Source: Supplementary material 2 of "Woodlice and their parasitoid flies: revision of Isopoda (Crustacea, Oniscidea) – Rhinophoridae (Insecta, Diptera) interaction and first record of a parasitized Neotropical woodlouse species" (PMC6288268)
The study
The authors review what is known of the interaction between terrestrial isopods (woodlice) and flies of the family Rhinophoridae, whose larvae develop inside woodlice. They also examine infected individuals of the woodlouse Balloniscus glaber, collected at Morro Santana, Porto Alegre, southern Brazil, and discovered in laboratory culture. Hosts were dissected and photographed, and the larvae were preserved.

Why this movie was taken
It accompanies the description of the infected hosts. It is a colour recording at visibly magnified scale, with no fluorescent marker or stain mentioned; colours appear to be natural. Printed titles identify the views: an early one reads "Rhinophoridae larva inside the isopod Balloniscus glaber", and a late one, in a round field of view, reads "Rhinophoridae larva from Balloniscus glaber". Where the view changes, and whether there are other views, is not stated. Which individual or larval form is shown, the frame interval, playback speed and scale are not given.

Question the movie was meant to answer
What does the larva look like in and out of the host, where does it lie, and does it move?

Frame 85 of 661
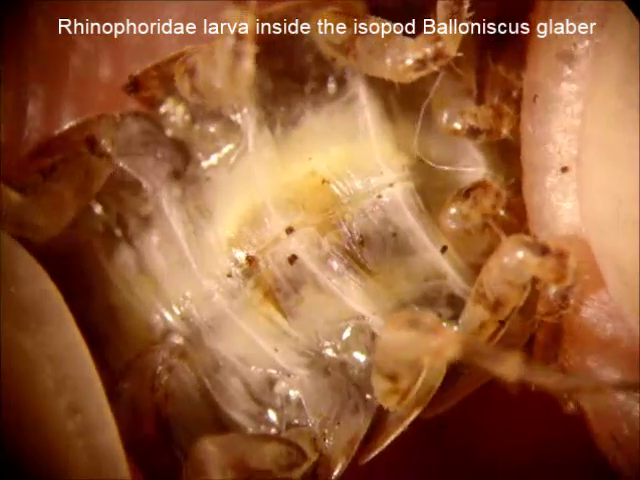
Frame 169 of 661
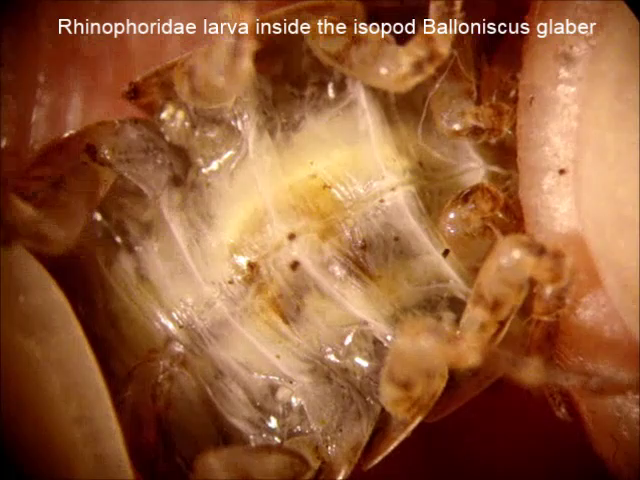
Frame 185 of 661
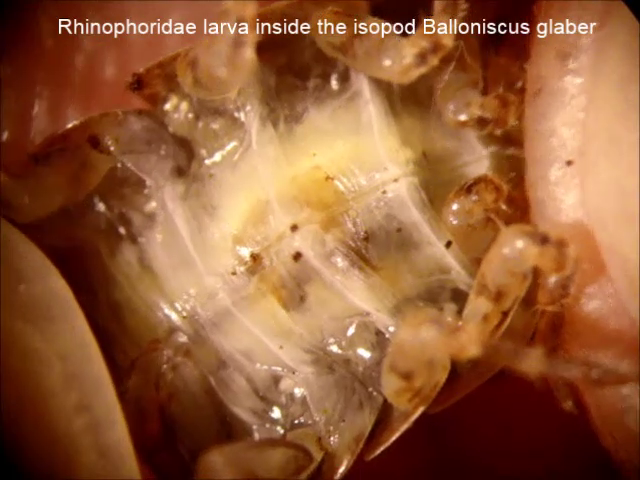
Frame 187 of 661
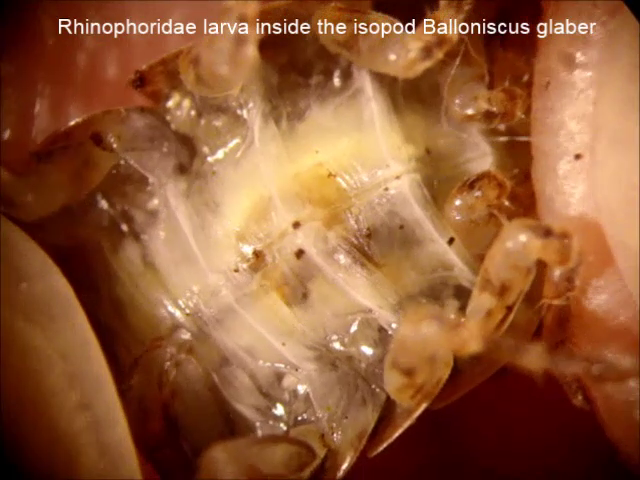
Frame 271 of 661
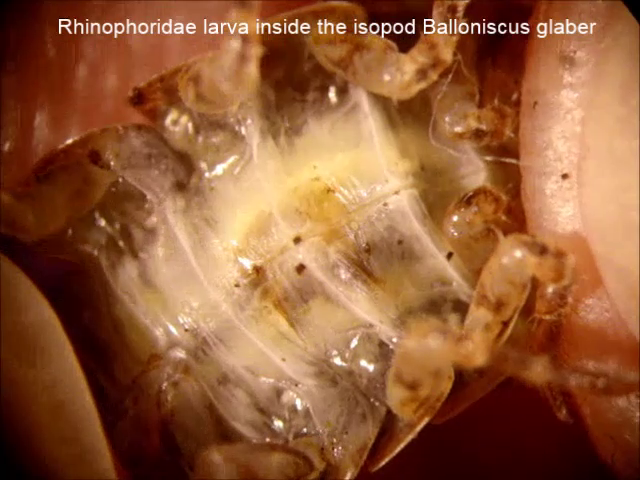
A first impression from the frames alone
Amber material swings back and forth inside a host whose legs are mostly still. Frames: the amber wedge darkens to about frame 121, pales by about 153, darkens by 169, pales by 185, darkens again at about 205-235 and pales by about 250, while the overlying specks keep their places. Most of these swings happen without leg strokes, so host struggling does not drive them. Established knowledge: both fly larvae and isopod guts or digestive glands contract. Inference: larval body-wall contraction or larval gut peristalsis is likely. This is the movie's best evidence for a living larva in place, but the mover has no identified outline.

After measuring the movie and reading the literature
Fly larva may be stirring inside living woodlouse
In one film of one parasitised woodlouse, an amber patch under the belly plates darkens and pales several times while skin marks above it stay put; the fly larva moving is the likeliest cause, but pressure from the host's own body shifts is not ruled out.

What is missing comes first. There is one host, one film, no uninfected control and no dissection of the filmed animal, so the film cannot show which tissue moves.

What it does show is real. I locked the frames to dark specks in the belly skin. Between frames 85 and 263 the amber wedge goes through seven phases of darkening or paling, each 3.5 to 12 lightness units. Of 285 windows over the belly, only one, on the wedge itself, reaches the wedge's range, although 51 vary noticeably, some with another time course. The first reader's dates are right. The wedge does not travel sideways; it shortens and is veiled, as though pale tissue came over a darker background.

Legs are a partial alibi for the host. Measured relative to the sternites, they move 0.6 to 1.8 px per step (median) in 7 of 7 phases, against 16 px in the opening struggle. No leg step exceeds 2.7 px in 4 of 7; in the other 3 there are isolated larger steps. Leg motion does not track tone. The host's trunk is not exonerated. Its vertical shifts do track tone, and 4 of 7 phases coincide with shifts of 6 to 12 px. The other 3, including the largest paling, have under 2 px of vertical shift, and all 7 keep their sign after the shift is regressed out. A larva pushing on the belly wall, or a host squeezing its larva, would both give such coupling.

The stated refuter, that tone follows focus, needs a frank answer. Sharpness of the nearby specks does track tone (r -0.79), so the skin tilts or changes depth. But blurring a dark frame changes wedge lightness by less than 2 units, against the 12 observed, and a pale and a dark frame can be equally sharp. Compression steps are small. Changed glare from tilt is not fully excluded.

The paper reports one larva filling each host, with an empty gut the only organ left, and shows it beneath the sternites. Live larvae have pale lobes beside a red-brown gut. A larva shifting its lobes over its gut is therefore my best explanation, at about 60%; body wall and gut cannot be told apart. Passive squeezing by the host is the main rival.

All five figures were opened; none plots the motion, and the passages read do not mention it. Fly larvae are known to crawl by peristaltic waves. Older accounts by Thompson and Bedding were not readable. This is a modest, expected behaviour, seen once.

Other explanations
1. Passive displacement of larva or fluid by host trunk muscles or slow body shifts, about 27%. For: body-shift correlation and consistent sign in 4 of 7 phases; local tilt. Against: 3 of 7 phases, including the largest, with under 2 px vertical shift; all 7 keep their sign after regression; no leg correlation. Out-of-plane pressure and isometric muscle tension cannot be seen.
2. Host gut or digestive-gland contraction, about 8%. For: these organs contract (established knowledge). Against: the paper reports only the empty gut left, shown in dorsal view, while the film is ventral; not checked in this host.
3. Optical artefact (focus, tilt, lighting, codec), about 5%. For: speck sharpness r -0.79. Against: simulated blur changes L* by 2 or less; equal sharpness at pale 189 and dark 231; flat control patch; small keyframe steps. A change of surface angle altering glare is not fully excluded.

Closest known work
Nearest opened: PMC6288268, the source paper. Same film, host and larva; it gives larval position and a live excised larva. Left as new: only the timing and description of tone change under the sternites.
PMC6976704 (opened, keyword passages): first-instar rhinophorid locomotion (somersaulting or leech-like crawling); no late-instar motion in a host in those passages.
PMC3156121 (opened, a check, keyword passages): Drosophila larvae, and other Diptera, crawl by peristaltic waves from tail to head; same class of movement, free larva, no host.
PMC10380580 (opened, keyword passages): tachinid larva in its funnel and cloak in a caterpillar; no larval-movement passage found.
Thompson 1934 and Bedding 1965/1973 are the likeliest places for earlier descriptions and were not read. Seven searches found no measured motion of a rhinophorid in a live woodlouse.

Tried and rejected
Rejected as sufficient: blur, general lighting, keyframes, leg strokes. Not rejected: coupling to body shift. Sideways swinging of a solid body: not supported. Regular rhythm: too few, irregular cycles. My first leg measure mixed legs with body drift and was replaced by a check (a check failed on a code error). Excised larva as positive control: inconclusive. An earlier draft contained a mistaken paper number, now removed, and gave too little weight to speck sharpness and body shift.

